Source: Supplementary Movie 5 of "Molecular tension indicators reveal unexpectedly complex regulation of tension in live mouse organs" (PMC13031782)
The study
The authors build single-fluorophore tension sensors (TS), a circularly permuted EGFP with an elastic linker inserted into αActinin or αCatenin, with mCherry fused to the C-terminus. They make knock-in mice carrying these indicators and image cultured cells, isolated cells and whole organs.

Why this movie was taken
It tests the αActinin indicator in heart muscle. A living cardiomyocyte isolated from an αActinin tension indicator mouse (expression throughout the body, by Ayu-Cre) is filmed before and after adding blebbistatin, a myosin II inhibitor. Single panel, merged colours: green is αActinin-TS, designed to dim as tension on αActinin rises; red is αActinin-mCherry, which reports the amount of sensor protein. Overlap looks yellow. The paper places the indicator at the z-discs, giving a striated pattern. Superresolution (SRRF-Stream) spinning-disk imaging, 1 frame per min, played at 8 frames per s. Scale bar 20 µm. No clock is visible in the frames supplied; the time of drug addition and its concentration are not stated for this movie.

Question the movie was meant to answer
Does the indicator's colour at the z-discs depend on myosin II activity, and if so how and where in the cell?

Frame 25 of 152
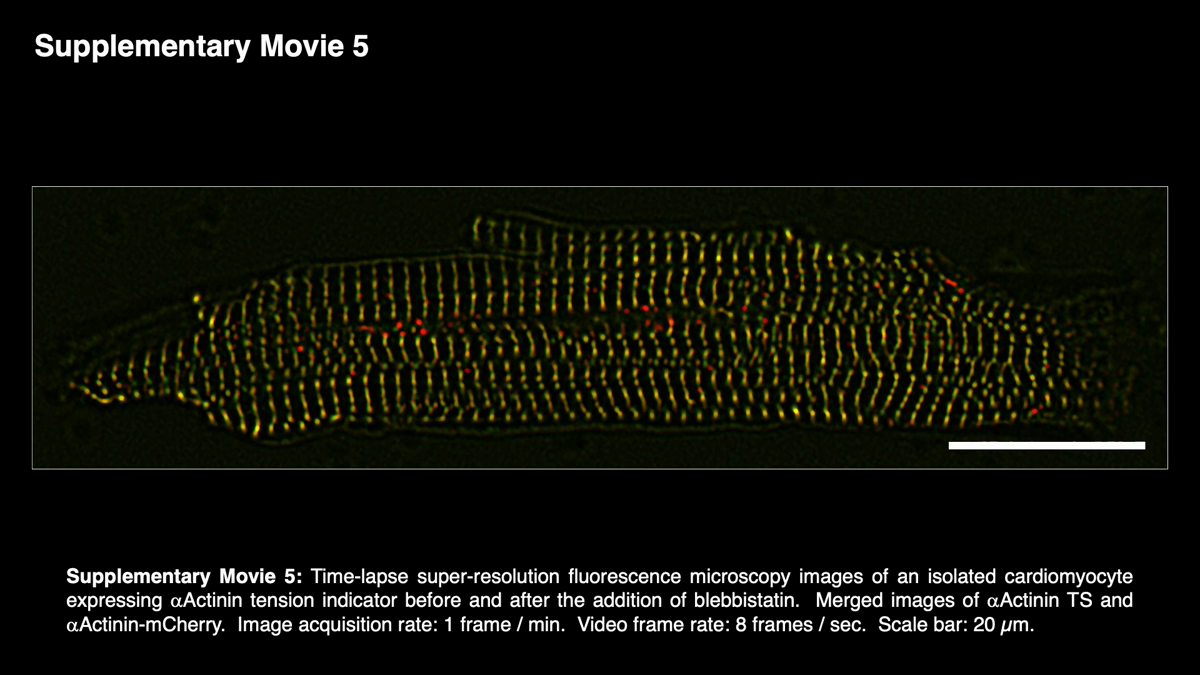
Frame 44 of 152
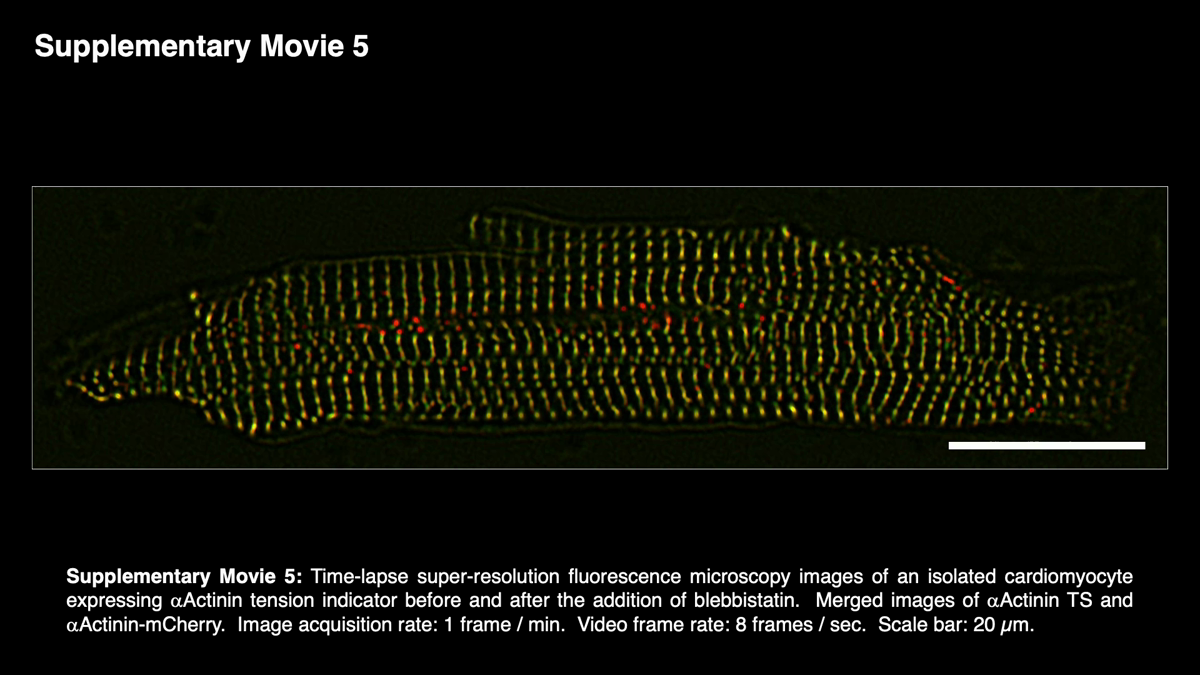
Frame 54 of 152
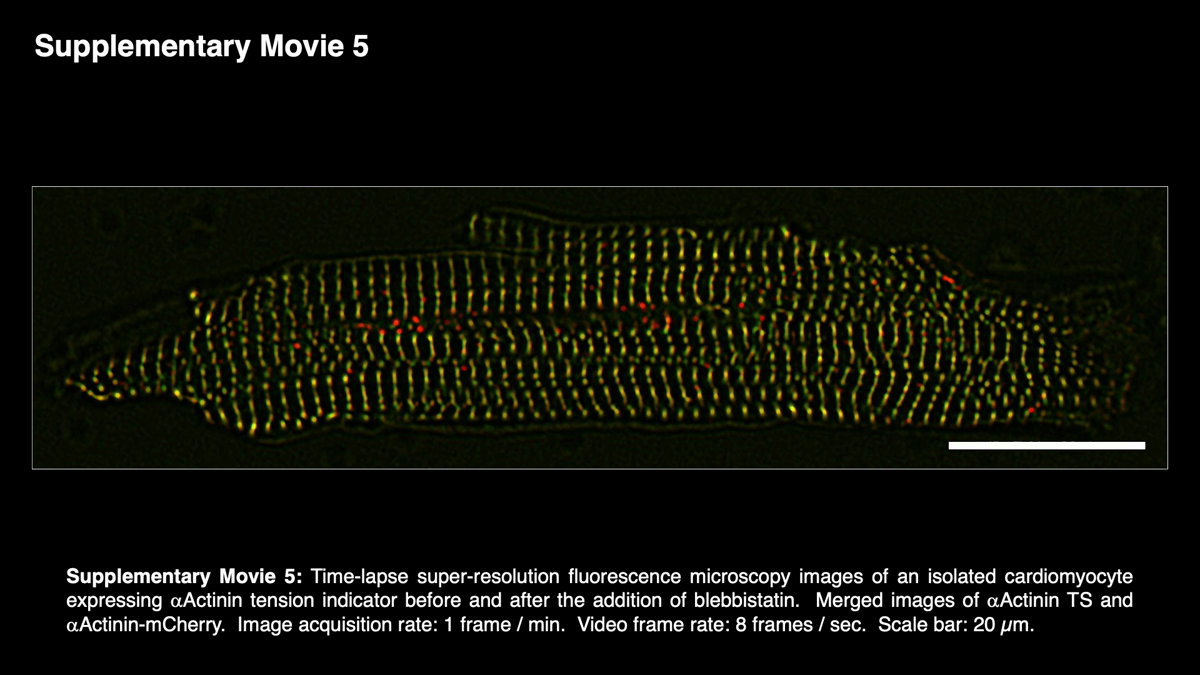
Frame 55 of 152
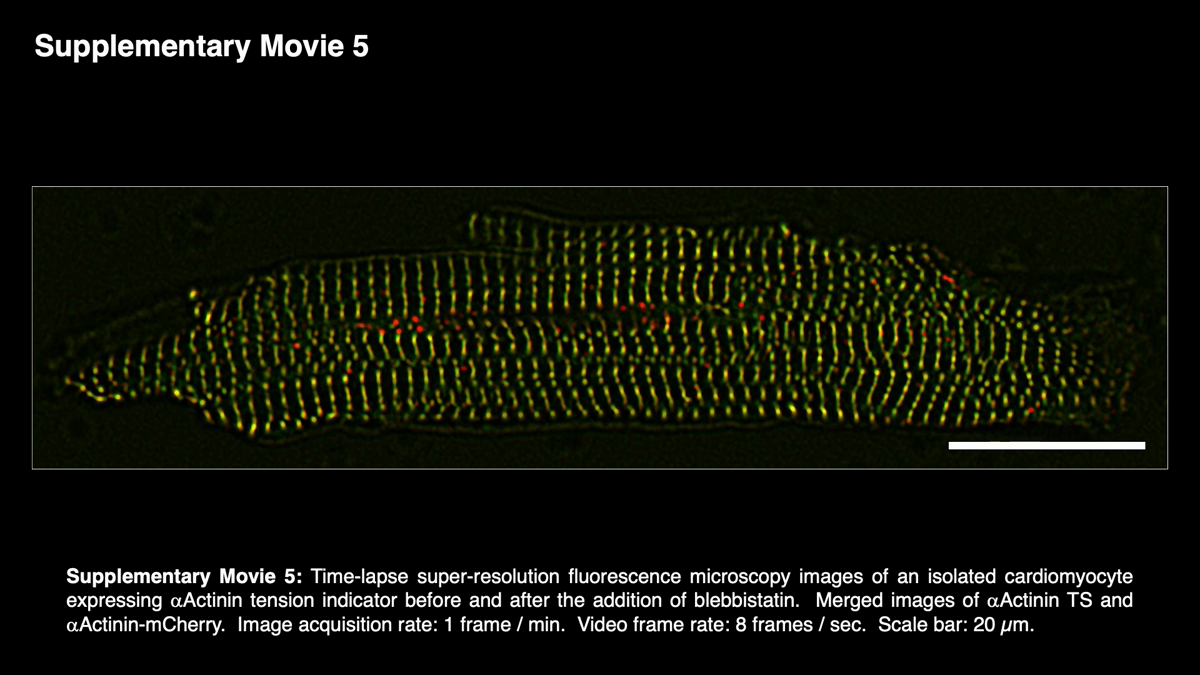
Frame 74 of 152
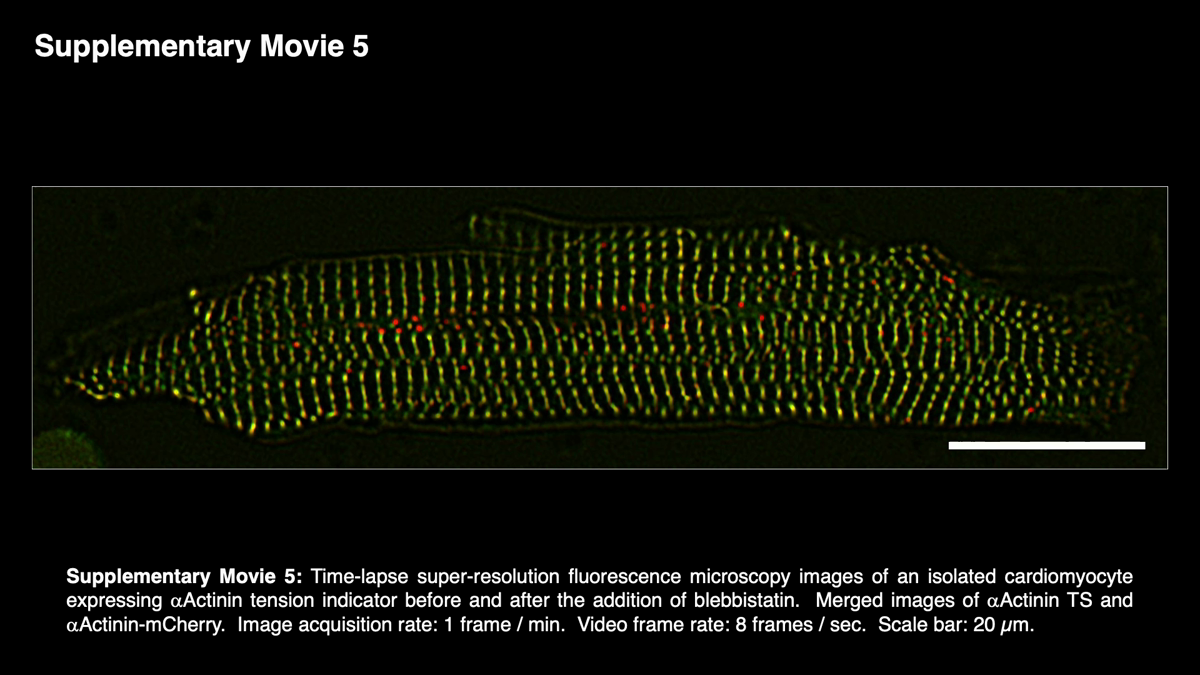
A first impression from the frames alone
ΑActinin-TS brightens in a near-synchronous step instead of a gradual rise. Seen: between consecutive one-minute images, TS at the z-discs rises by about 12% while mCherry rises by under 3%. Nearly 95% of segments take part. A further 4-5% ratio gain follows one image later, and then the ratio levels off. Sharpness and position barely change. Established: blebbistatin blocks force production by myosin II, and TS is designed to brighten on unloading. Inference: resting myosin load on the z-disc lattice is probably lost across the whole cell within one or two minutes. This could be because drug reaches the whole cell almost at once, or because the coupled sarcomeres release cooperatively past a threshold. A TS-only acquisition change or added drug fluorescence could give the same step. The cell outline and empty area do not follow it, which argues against a simple gain change.

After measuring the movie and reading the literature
Heart-cell tension sensor brightens suddenly, eight minutes late
In the one heart cell filmed, about eight to nine minutes after a myosin blocker was added, the green tension signal rose in all 405 measured z-disc segments within about three one-minute images; the paper's own Fig. 4F already plots this jump, and its cause and timing are untested, with slow mixing of the drug the plainest account.

What could not be tested comes first. No vehicle exchange, insensitive sensor in heart cells, drug tracer or faster recording is available, so the cause of the event is not established here. There is one cell and one drug addition.

The first reader saw the heart cell's green tension signal jump almost everywhere at once. That is in the pixels. The green-to-red ratio rose in 405 of 405 z-disc segments. Between two successive images green gained a median 11.0% and mCherry 1.3%; the ratio rose 9.6%, then 4.9%, then 0.3%. Control pairs just before changed by 0.3-0.7%. Masks redrawn in each image give the same course. Supplementary Movie 6 shows it too, but is a crop of the same recording.

The timing is uniform: by the main image 61-71% of the rise was complete in every tile along the cell, and 65-66% at every depth from its edge. One image per minute resolves nothing faster. It is a steep sigmoid over three images, with a forerunner and a plateau that later gives way to further rise.

Acquisition is an unlikely cause: disc-free outlines and the empty field do not brighten, and mCherry is nearly steady. Several measurements cut the other way. Green between discs rose 17% with little red, red-only spots gained green, and gain did not scale with starting green. Drug fluorescence or an SRRF effect may contribute. Sarcomeres did not lengthen.

Relaxation is the leading reading, because the sensor brightens with blebbistatin in other cells and an EGFP control does not; yet a flexible-linker control also rises, more slowly. "Resting myosin load" needs correcting. The authors' later protocol keeps these cells in BDM, itself a contraction suppressant, and calls the response additional relaxation beyond that state. Half the medium is exchanged, to 10 µM, with mixing time not recorded. MDCKII cells respond within minutes; here the jump comes eight to nine minutes after the disturbance at frame 25. Late arrival of drug is the plainest account (inference), and then synchrony needs no cooperation between sarcomeres.

It is not new. Fig. 4F plots this jump, from about 103 at 8 min to 116 at 10 min, with the same early dip and late rise. The text reports only an increase. Reviewers questioned the early drop and drug fluorescence; the passages read do not discuss the jump. The movie adds whole-cell uniformity, which is expected. A cooperative threshold remains possible but unsupported.

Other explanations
1. Blebbistatin fluorescence or other added green in the cell as the main cause. About 18%. For: off-disc green +17% with little mCherry; non-scaling gain; a reviewer raised drug fluorescence; blebbistatin and its aggregates are fluorescent and disturb the GFP channel. Against: gains are largest on bright disc pixels (+8 to +14 grey levels, against +1 to +2 in dim ones); empty field barely changes; linker-free EGFP cells show almost no rise in MDCKII; non-fluorescent p-AmBleb also raises the sensor. These controls are in other cells. SRRF is non-linear, so off-disc and additive arguments are weak both ways.
2. Cooperative threshold release of coupled sarcomeres. About 6%. For: sigmoid and cell-wide. Against: nothing separates it from drug arrival; no sarcomere length change; BDM already suppresses contraction.
3. Green-only acquisition or gain change. About 7%. For: green only, synchronous, off-disc green follows. Against: disc-free outlines do not follow; it takes 3 images; Fig. 4F pools two experiments. No acquisition log.
4. Focus shift or fluid disturbance. About 9%. For: authors admit Z drift at drug addition; an object and a 0.5 px jolt appear one image later. Against: mCherry changes about 1% and the ratio stays up.

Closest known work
Nearest: PMC13031782 (source, opened). Fig. 4F plots the same step from 10 z-discs. What is left as new is only that it is uniform over 405 segments of this one cell at 1-min sampling, which is expected.
PMC13652716 (opened; same group's protocol): same sensor and cardiomyocyte assay; adds 10 µM, BDM throughout, half-volume exchange, mixing time not recorded, BDM-only control without change; the passages read do not describe the step.
PMC12900557 (opened): FRET α-actinin-2 tension sensor in iPSC cardiomyocytes, tension rises in contraction; a word search found no blebbistatin.
PMC4886532 (opened): blebbistatin fluorescence, aggregates and poor solubility; bears on a rival, not on tension.

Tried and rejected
A fixed z-disc mask from the time-averaged image was rejected because the shift at drug addition misaligns it. Registration to image 11 itself was rejected because the uninterpolated reference looks artificially sharp and shrinks the step; redone with a template that forces interpolation of every image. A first outline mask appeared to follow the step (+11% green), which went against my reading; its red was high, so it probably included disc edges, and disc-free outlines did not follow. A regional wave was sought by x, y and edge depth and not found. Sarcomere lengthening was sought by Fourier period and not found. Movie 3 as a no-drug null was not usable.

